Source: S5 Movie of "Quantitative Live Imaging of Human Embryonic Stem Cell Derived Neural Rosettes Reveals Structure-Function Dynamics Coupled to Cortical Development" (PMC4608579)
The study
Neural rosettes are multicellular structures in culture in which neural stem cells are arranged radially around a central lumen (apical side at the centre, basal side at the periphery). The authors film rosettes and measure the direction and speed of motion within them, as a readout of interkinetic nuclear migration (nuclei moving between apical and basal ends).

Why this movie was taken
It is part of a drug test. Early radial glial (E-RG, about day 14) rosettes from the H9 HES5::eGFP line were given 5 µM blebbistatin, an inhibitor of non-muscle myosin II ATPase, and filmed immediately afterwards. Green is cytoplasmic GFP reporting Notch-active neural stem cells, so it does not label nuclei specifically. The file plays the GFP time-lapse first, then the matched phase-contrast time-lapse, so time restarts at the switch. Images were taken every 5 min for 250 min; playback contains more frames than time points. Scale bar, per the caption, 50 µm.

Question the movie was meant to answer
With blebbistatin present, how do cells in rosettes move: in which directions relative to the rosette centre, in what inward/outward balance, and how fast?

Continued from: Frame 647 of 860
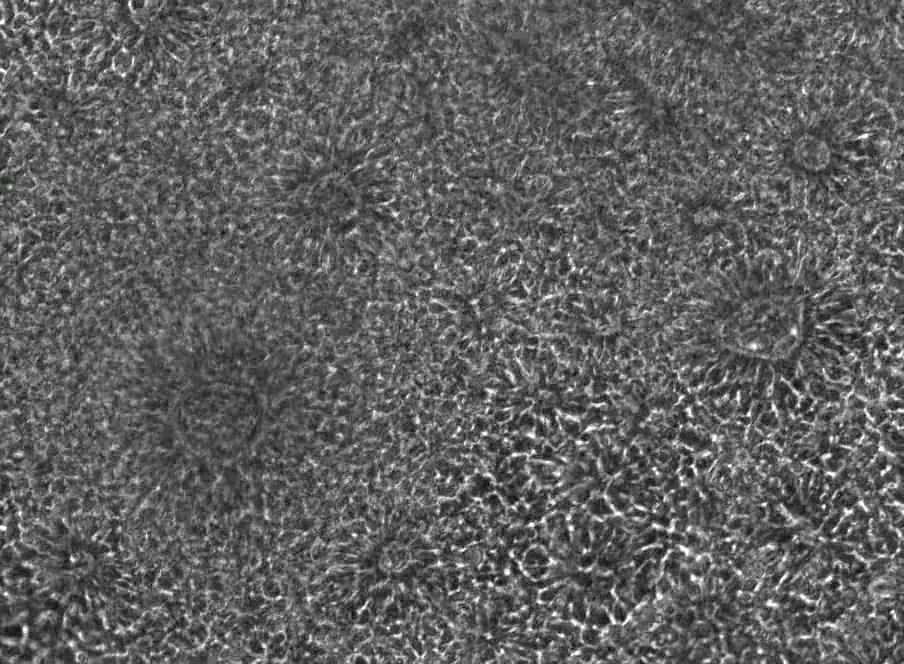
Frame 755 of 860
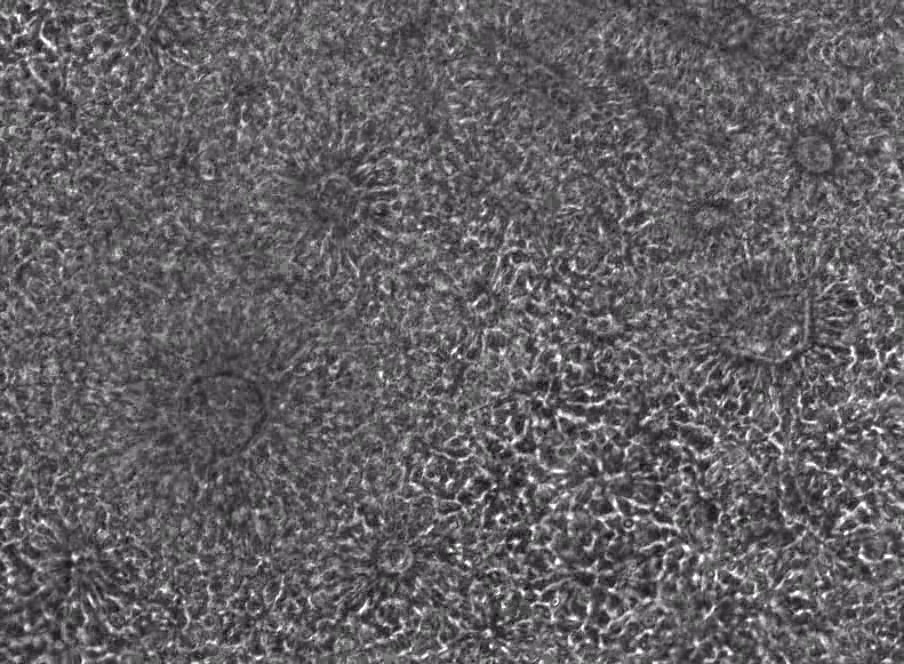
Rosette cells keep apical boundaries visible around their lumens through roughly another 50 minutes of the phase-contrast record (ten 5-minute steps, estimated from playback), so blebbistatin has not visibly broken the junctional belt. The larger GFP-bright rosette's rim sharpens into a nearly complete ring whose radius grows by about 5%, and the angular lumen's straight side steps slightly outward. Slow relaxation of apical actomyosin could begin this way; so could luminal filling or a small change of focal depth. The straight side stays straight, which residual tension or cell packing could explain. Beside it, the right-hand refractile body elongates and shows separate bright ends, with division, fragmentation or a refractile halo all possible.

Below that lumen, the radial fringe breaks into shorter, irregular segments midway and stays less ordered, so the elongation I proposed last time was not sustained there, although spokes beside the straight side persist. Spokes around a small round lumen nearby also fade while its rim stays the same size. A focal shift could explain the fading without basal detachment.

Between rosettes, cell borders keep remodelling, and compact radial centres dissolve into network. Motility therefore continues, but inward/outward balance and speed still need flow measurement.

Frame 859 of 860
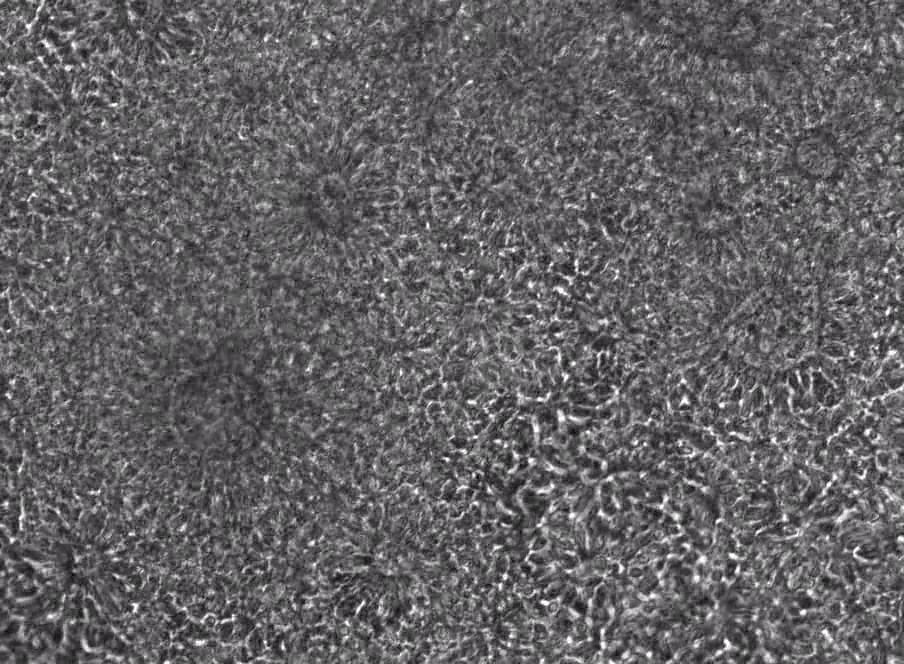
Rosette cells keep their radial arrays to the end of the record, about three hours into blebbistatin (38 five-minute steps, estimated from playback), while the apical boundaries of two rosettes move outward. The larger GFP-bright rosette's rim widens on every side, by nearly 10% in radius over these last 45 minutes, roughly 15–20% more than when it first became traceable. The angular lumen's straight side and lower boundary also shift outward. Relaxing apical actomyosin could let the cells' apical surfaces spread: in mouse neuroepithelium, inhibiting ROCK, which activates myosin II, enlarges them (PMC6633395). Luminal filling or a changing focal depth could also contribute, and a small round lumen nearby keeps its size for most of the interval, so any relaxation is not uniform.

The angular lumen's boundary fades as it widens but its lower edge stays traceable, and its refractile bodies disappear within about 15–20 minutes, lost from the lumen or from focus. Radial cell bodies beneath it form a clear fringe that later breaks up in places. The smaller GFP-bright rosette ends with a clear central ring.

Between rosettes, cells continue remodelling their borders into new branches and short columns, so motility persists. I cannot trace a fast inward or outward run of nuclei here; whether blebbistatin slowed or rebalanced migration needs measurements against untreated rosettes.

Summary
Rosette neural stem cells span from a central lumen to an outer basal edge; adherens junctions and actomyosin normally hold their apical ends together. In other neuroepithelia, nuclei shuttle along this axis with the cell cycle, driven by microtubule motors and actomyosin in tissue-dependent proportions. Blebbistatin tests myosin II's share.

Each channel plays 39 distinct images, about 190 min at 5-min steps rather than the stated 250 min. Both GFP-bright rosettes kept their radial spokes and centres throughout, while GFP-rich segments shifted slowly. Stepwise brightness changes affected the background too, so they do not report Notch activity. At the cluster's edge, bright bodies rearranged by about 45 min and became granular by about 2 h.

The phase-contrast record covers the same period. It revealed further rosettes and continuing border remodelling between them. Refractile bodies sat against the angular lumen's boundary from about 40 to 155 min. In the second half two lumens slowly widened. The arrays therefore survived and cells kept moving, although the drug's effective activity is unknown.

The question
This movie answers the question only partly. Direction: GFP-rich segments around the larger rosette moved more along the radius than around it, both inward and outward, without a fast apical run (frames 1–429). Balance: close to even. Of 184 one-hour tracks, 37 moved inward and 44 outward by more than about a tenth of the lumen's radius, with no significant net drift; the smaller rosette, and rosettes in the study's untreated movie, leaned slightly outward. Speed: average displacement was roughly a tenth of the lumen's radius per hour. Untreated segments moved somewhat further on screen, but neither movie shows a scale bar and magnification may differ, so slowing is not established. Cytoplasmic GFP and phase contrast also do not resolve nuclei. In zebrafish retina, 100 µM blebbistatin greatly reduced nuclear movement and no rapid apical runs were found (PMC2791877); the dose here is 5 µM.

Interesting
1. Rosettes keep their architecture for about three hours. Junctions and microtubules may maintain apical attachment with little myosin II activity; mouse spinal neural tube closure also tolerates blebbistatin (PMC4510849). Confidence is high for persistence, low for the cause, because the dose may be weak or blue light may inactivate the drug (PMC4886532). Test: stain phospho-myosin, ZO-1 and N-cadherin, with dose series and a photostable inhibitor such as para-nitroblebbistatin.

2. Rosettes form where HES5::eGFP is dim, including one with an angular lumen (frame 539). Epithelial order may not require strong HES5 reporter activity, or Notch state may differ between rosettes. Confidence is moderate, since thickness and illumination also affect brightness. Test: confocal GFP normalised to a constitutive marker, plus HES5 and PAX6 staining.

3. Lumens widen late: the larger GFP-bright rosette's apical rim grows about 15–20% in radius between about 50 and 190 min, and the angular lumen's walls move outward (frames 647–859), while a small round lumen stays nearly constant. Partly traceable lumen walls in the untreated movie fluctuate without a lasting increase. Loss of apical tension would explain this. Confidence is good for the widening, low for the drug as cause, because focus or luminal filling could contribute and the control is one movie. Test: confocal stacks of ZO-1-labelled rosettes with laser ablation of apical junctions, with and without drug.

